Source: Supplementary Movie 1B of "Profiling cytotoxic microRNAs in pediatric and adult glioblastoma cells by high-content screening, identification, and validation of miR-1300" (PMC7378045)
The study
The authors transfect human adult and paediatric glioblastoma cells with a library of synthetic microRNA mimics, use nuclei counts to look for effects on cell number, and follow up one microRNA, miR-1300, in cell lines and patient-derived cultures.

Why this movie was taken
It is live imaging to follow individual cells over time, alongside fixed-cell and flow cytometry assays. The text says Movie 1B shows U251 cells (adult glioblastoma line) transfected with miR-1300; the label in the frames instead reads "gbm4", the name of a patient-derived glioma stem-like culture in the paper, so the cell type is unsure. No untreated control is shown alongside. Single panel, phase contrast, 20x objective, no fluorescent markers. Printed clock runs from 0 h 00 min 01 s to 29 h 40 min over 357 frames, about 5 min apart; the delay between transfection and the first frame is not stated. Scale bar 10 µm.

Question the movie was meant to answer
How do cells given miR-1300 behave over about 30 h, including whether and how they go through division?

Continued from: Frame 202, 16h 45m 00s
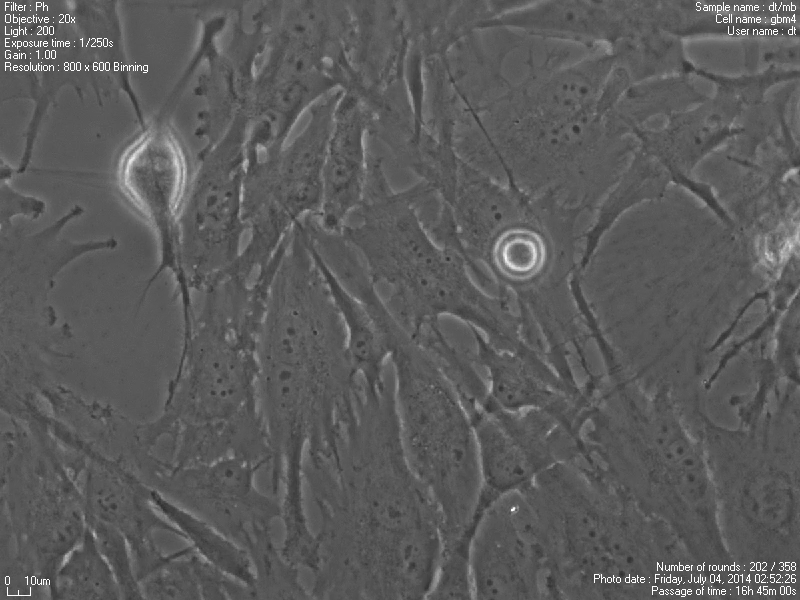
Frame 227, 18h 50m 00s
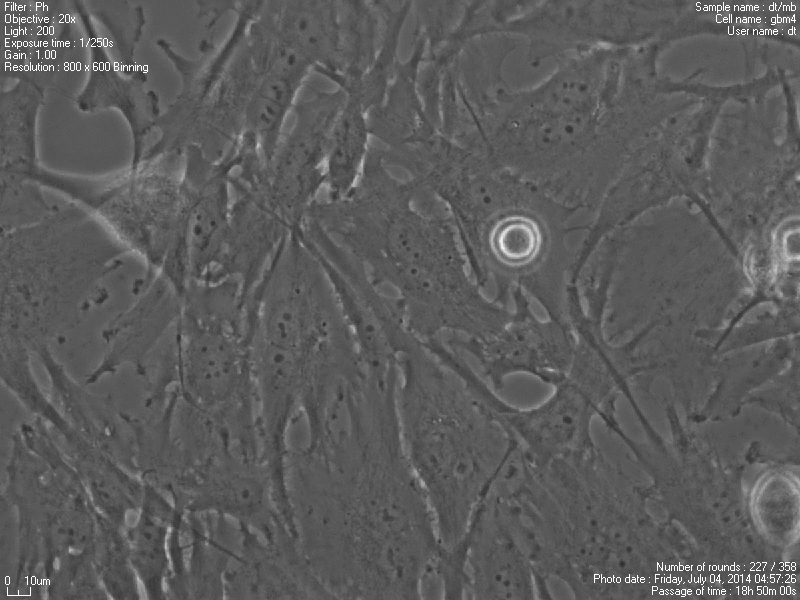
The broad left-hand cell appears to pass through mitosis without cleaving. It is nearly spherical by 17h 05m, still tethered, and dark transverse bands cross it from about 16h 50m to 17h 10m, which fits aligned or separating chromosomes. No furrow follows. It loosens from 17h 40m, about an hour after rounding up, and is a single, granular, spread body by 18h 50m. Cortical tension probably relaxed while adhesions and actin-driven protrusion returned. With its nucleoli already lost before it contracted, mitotic exit without cytokinesis, or slippage, fits better than a reversible interphase contraction. Nuclei cannot yet be counted, and a daughter hidden beneath neighbours remains possible.

The central sphere is uncleaved after about 14.5 h. Its radius has shrunk by roughly a fifth since it rounded, and it sits over a spread cell, so a loosely attached, possibly shrunken or dead cell now deserves as much weight as mitotic arrest.

At the lower right edge, another cell thickens into a tapered body by 18h 30m and is oval 20 min later, possibly mitotic rounding. Neighbouring cells extend thin lamellae into the left gap, so migration continues.

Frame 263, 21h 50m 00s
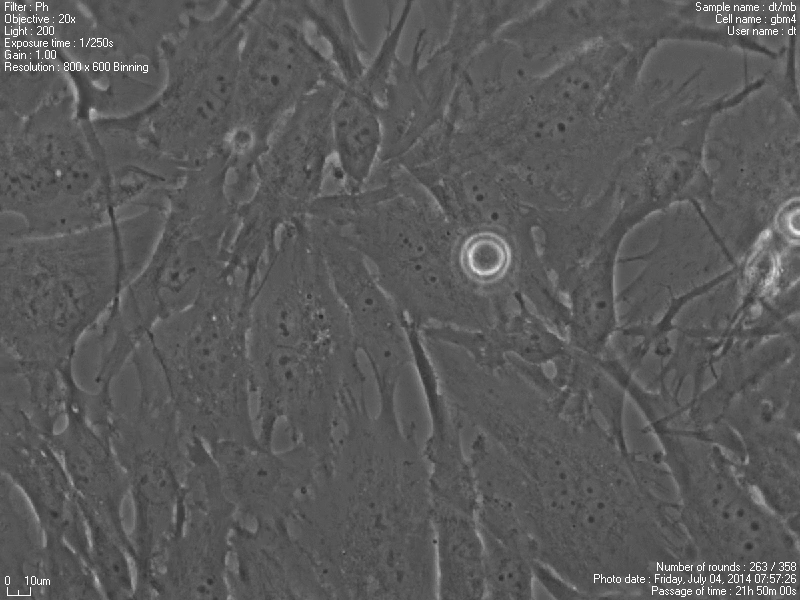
Cells again seem to enter mitosis and leave it uncleaved. A flat cell below centre, whose several rounded nuclear outlines suggest it is already multinucleate, loses those outlines and its nucleoli by 19h 45m, then retracts into a thick, tethered body. It is spherical at 20h 20m and is already spreading at 20h 50m, as one body with no furrow. Its half hour or so of rounding matches cells here that did cleave, so mitosis without cytokinesis fits better than simple contraction, though a hidden daughter cannot be excluded. Its withdrawal opens a gap that ruffling neighbours have largely closed by 21h 50m. Along the thin process stretched across it, a small swelling lengthens into a dark spindle, probably cytoplasm flowing along the process or a slender cell reinforcing it.

The oval cell at the lower right edge blebs at about 19h 45m and then flattens without visible cleavage. The field edge cuts through it, so slippage and an unseen furrow are both open. Far left, the cell that rounded at 17 h is widely spread, with many nucleoli again visible in one outline.

The central sphere is uncleaved after about 17.5 h and has shifted as a unit while its neighbours rearrange. This favours a loosely attached, possibly dead cell somewhat over arrest, though it neither blebs nor fragments. The ragged right-edge body has not recovered, so death there is likelier.

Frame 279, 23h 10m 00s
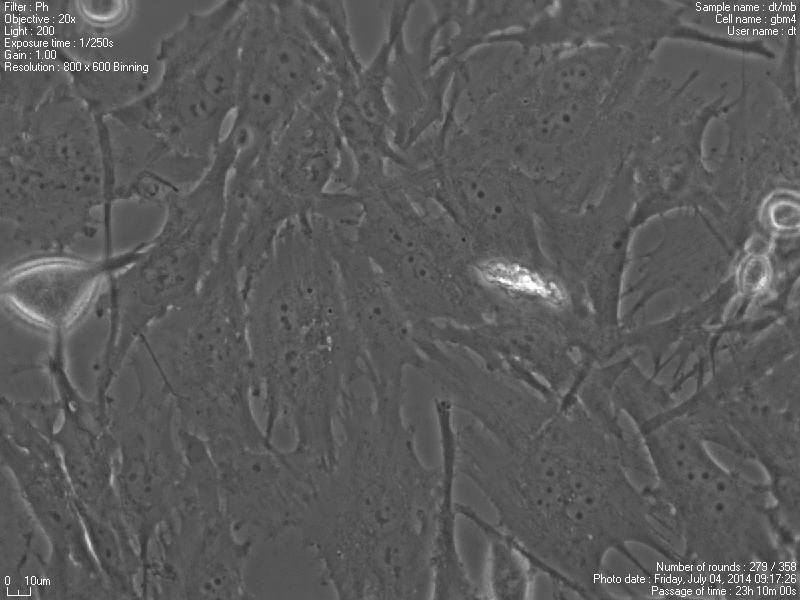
The central cell abruptly leaves its long rounded state after about 18 h, without a visible furrow. It is still a smooth sphere at 22h 05m, blebs all over by 22h 15m, and from 22h 45m draws out into a bright, granular spindle. Blebbing like this usually needs ATP and actomyosin contractility, so my lean toward an already dead cell now looks wrong. Arrest ending in apoptosis fits the blebbing; slippage followed by readhesion fits the lengthening. Later spreading or fragmentation should separate them.

A left-hand cell contracts between about 22h 55m and 23h 10m into a thick triangle tethered by three processes. It is not the cell that rounded at 17 h, which lies flat just above it, but a neighbour with an unusually large nucleus holding many nucleoli. Those nucleoli blur as it contracts, so mitotic entry, perhaps of a polyploid cell, is the likelier reading.

At the right edge, the ragged body resolves into smooth, bead-like bodies, probably late death. Below centre, the dark spindle loses its upper anchorage and retracts by 22h 45m, reopening part of the gap.

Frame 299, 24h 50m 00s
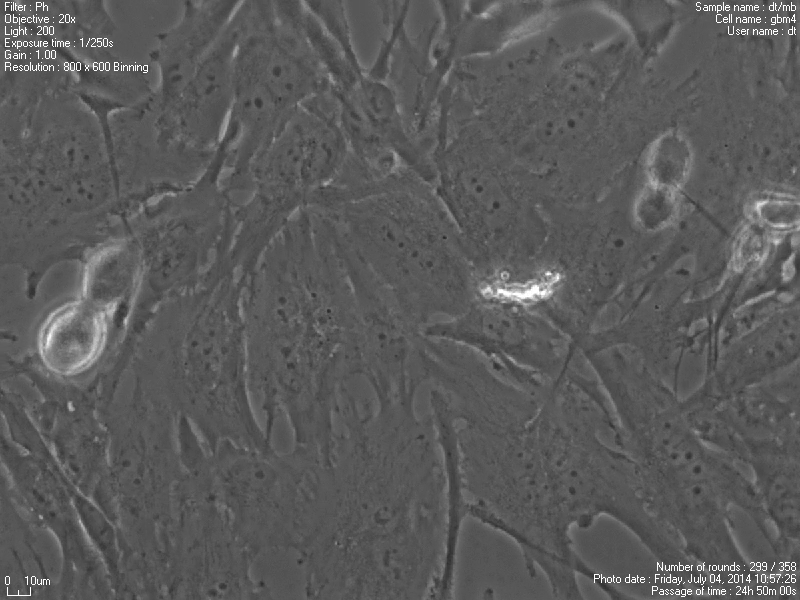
Two cells complete furrowing promptly while the long-rounded central cell probably dies. The left-hand cell, a tethered triangle at 23h 10m, is a smooth sphere by 23h 45m, lobed by 24h 00m and two bodies by 24h 15m, so its contraction was mitotic entry, with cleavage under an hour later. It briefly shows three lobes before settling to two, which could be polar blebbing or a tripolar furrow that partly regressed. The lobes stay joined at a neck at 24h 50m, so abscission is unproven.

At the upper right, a cell thickens by 24h 00m, is oval by 24h 35m and two-lobed by 24h 50m. Each lobe has a dark centre, probably its segregated chromatin.

The central cell does not respread: its bright, granular spindle shrinks into a curved, beaded strip with small vesicle-like bodies beside it. That favours apoptosis after prolonged arrest over slippage, although arrest itself was never shown. Nearby, spreading cells close the large right-hand gap, so protrusion persists.

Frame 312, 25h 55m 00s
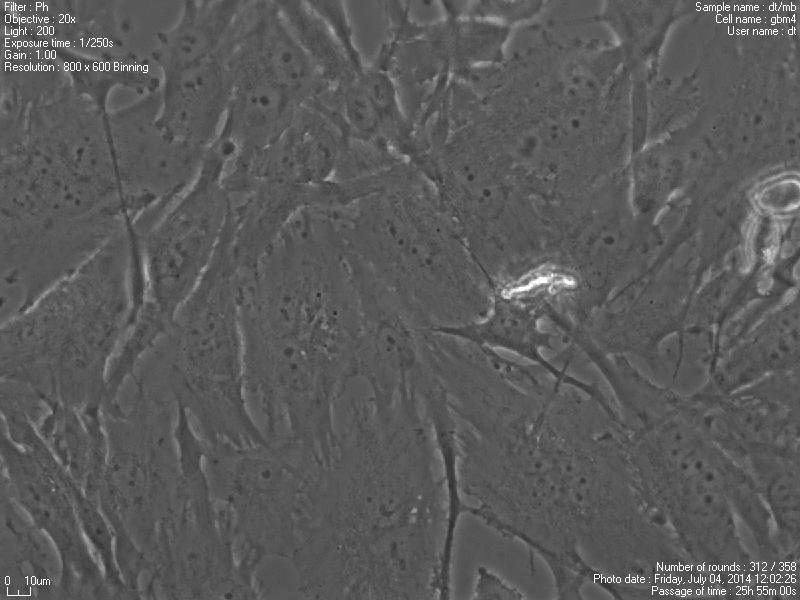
Both dividing pairs leave mitosis and flatten, but the left-hand one may not have separated. Its neck widens by 25h 00m, and by 25h 10m the lobes form one granular, ruffled-edged sheet with no boundary visible between them. That is only about an hour after its furrow appeared, so the furrow may have regressed and left a binucleate cell. However, daughters overlapping or moving out of view would look similar, and nuclei cannot be counted here. The upper-right pair loses its phase-bright rims more gradually and is nearly flat by 25h 45m. Falling cortical tension and returning adhesions would explain this, although its daughters' borders are also lost among neighbours.

The central remnant condenses further and tilts without spreading or blebbing, so it is probably a corpse moved by the live cells beneath it, strengthening the death reading. The cell below it draws into a thicker body with sharp processes, probably by contraction. Beside the left-hand sheet, a slender cell lengthens into a spindle along a thin process, so interphase remodelling continues.

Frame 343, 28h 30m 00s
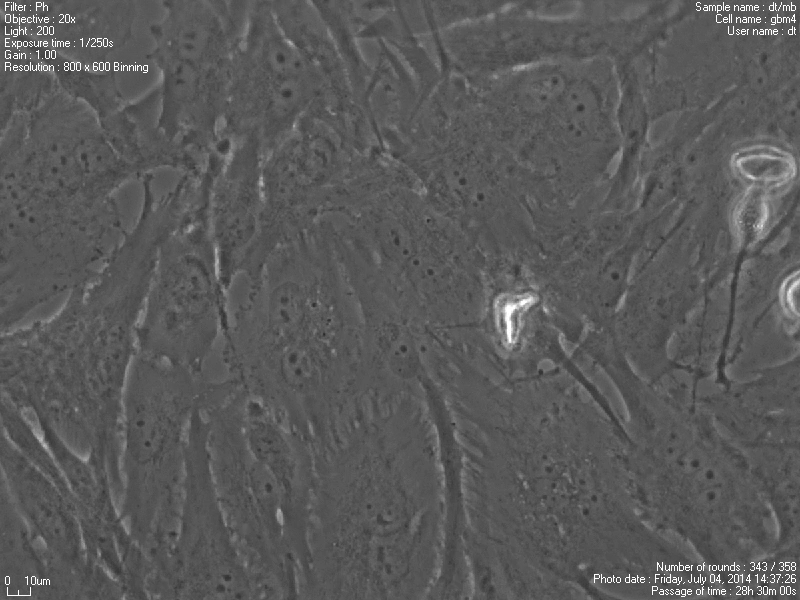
One more cell probably divides in this interval. Beside the left-hand spindle cell, a flat cell loses its dark nucleoli between 25h 55m and 26h 05m, while still spread, then draws up into a thick body by 26h 20m and a compact, bright spindle tethered at both ends by 26h 40m, with a faint dark band across it. It lengthens from 26h 50m and narrows at 27h 05m. By 27h 30m two granular bodies lie apart along its axis, joined only by a thin dark thread. Nucleolar loss, a plate-like band and paired bodies with a bridge fit mitosis in a cell that never let go of its tethers. The upper body is crowded by a neighbour, so its origin is less certain, and the thread still links them at 28h 30m.

The sheet left by the earlier left-hand division now shows at least two separate clusters of nucleolus-like spots with no border between them, which supports a regressed furrow and a multinucleate cell.

The central remnant bends and straightens without respreading, consistent with a corpse shifted by cells beneath it. The right-edge bodies remain: one changes from round to flattened oval, probably by tilting or deforming, which leaves late death likely but unproven. Another rounded cell appears at that edge by 28h 05m, its stage unclear. Below centre, spreading neighbours close the forked cell's gap while its stalk thickens, so migration persists late in the movie.

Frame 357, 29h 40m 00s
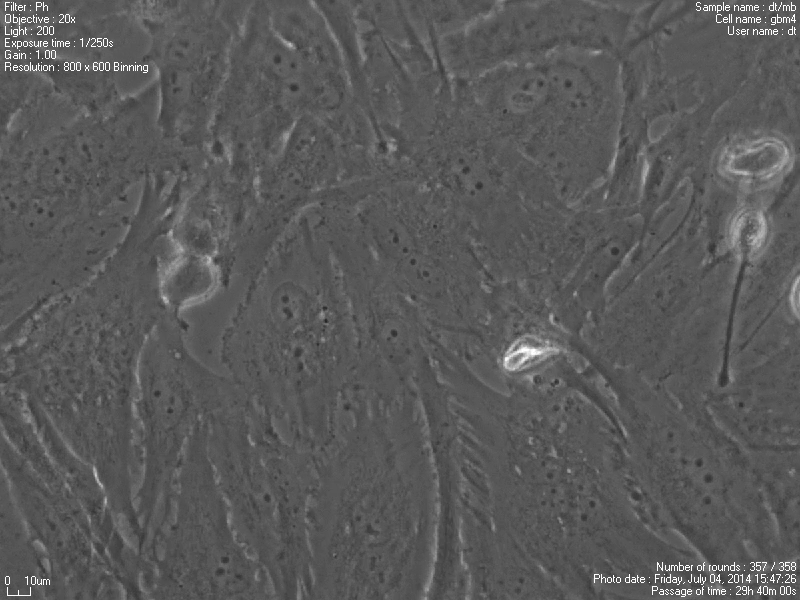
The left-hand cell next to the slender spindle cell probably enters mitosis and starts to cleave just as the movie ends. It is still flat at 28h 40m, has drawn in its margins by 28h 55m, is a thick oval at 29h 05m and nearly round 10 min later. It elongates unevenly by 29h 30m and is two lobes pinched at a waist by 29h 40m. Rounding to furrow takes about 35 min, so spindle assembly and actomyosin ring constriction probably still work here. Regression remains possible and abscission is unseen.

The central remnant folds flatter without respreading, as a corpse would. At the right edge, a granular body compacts above a persistent dark process, so it may be a tethered cell rather than a loose corpse. A thin process beside it disappears, probably by retraction.

Overall, these cells show prompt furrowing, rounding without visible cleavage, and one prolonged rounding ending in probable death, but without a control none can be credited to miR-1300.

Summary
These glioma cells alternate between two actomyosin-driven states. In interphase they crawl on thin, ruffling lamellae. For division they loosen adhesions and round up under cortical tension, some while still tethered. Open gaps at the start are mostly filled by 29h 40m, so protrusion and adhesion persist throughout. Many cells furrow, at about 50m, 3h 55m, 4h 15m, 5h 20m (two cells), 5h 55m, 6h 20m, 6h 40m, 7h 10m, 8h 50m, 10h 35m, 13h 30m, 14h 20m, 24h, 24h 40m, probably 27h 05m, and 29h 35m. Several cleave within about half an hour of rounding. Exit is less consistent. Apparent furrows lose their boundary around 7h 35m, 11h and 25h 10m, and other cells flatten with no visible cleavage, for example at 5h, 10h 25m, 13h, 18h and 20h 50m. One central cell stays a smooth sphere from about 4h 10m to 22h 05m, blebs at 22h 15m, then shrinks to a bright remnant that never respreads. Prolonged mitotic arrest ending in apoptosis is the probable reading, but its chromosomes were never visible.

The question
The movie answers it partly. The cells keep crawling, enter mitosis and can furrow (50m, 4h 15m, 29h 40m), so there is no uniform block to mitotic entry or ring constriction. Completion is less secure. Some pairs end as separate spread bodies (50m to 2h; 4h 15m to 5h; 7h 10m to 8h), but others seem to fuse back (6h 40m to 7h 35m; 24h to 25h 10m, where one sheet later holds several clusters of nucleolus-like spots). Two cells lose their nucleoli, round up and respread whole (16h 25m to 18h 50m; 19h 45m to 20h 50m). Cytokinesis failure in a subset is therefore likely, though overlapping daughters can look similar and abscission is never shown. One cell probably died after long rounding, and a sphere at the right edge seems to stay round from about 8h 45m to the end, with gaps out of view. A companion movie from the same session carries the same gbm4 label with no treatment stated, so it is not a certain control, and none of this can be assigned to miR-1300.

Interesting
1. The central cell stays round for about 18 h without cleaving, losing roughly a fifth of its radius in the first 12 h, then blebs. It could be checkpoint arrest ending in apoptosis, or a cell detached in interphase that died later. I am fairly sure it died, less sure it was mitotic. H2B and caspase-3/7 reporters, with a checkpoint-kinase (Mps1) inhibitor, would separate these.

2. Some cells lose their nucleoli, contract to tethered, thick bodies and respread without a furrow (16h 25m to 18h 50m; 19h 45m to 20h 50m). Because nucleoli go before the contraction, as at mitotic onset elsewhere [PMC11101645], I favour mitosis without cytokinesis over a RhoA/ROCK tension surge, with moderate confidence. A chromatin label with a RhoA sensor and an anillin or midbody marker would test it.

3. A left-hand cell with a large, many-nucleolus nucleus splits into three lobes at 23h 50m, settles to two, then becomes one sheet by 25h 10m. A multipolar division of a polyploid cell is possible, since tetraploid cells can divide multipolarly in other systems [PMC3208627]; polar blebbing is the alternative. No clear furrow forms between about 14h 20m and 24h although cells keep rounding, which could be chance in one field. Centrosome and chromatin labels, many fields and a control mimic would distinguish these.

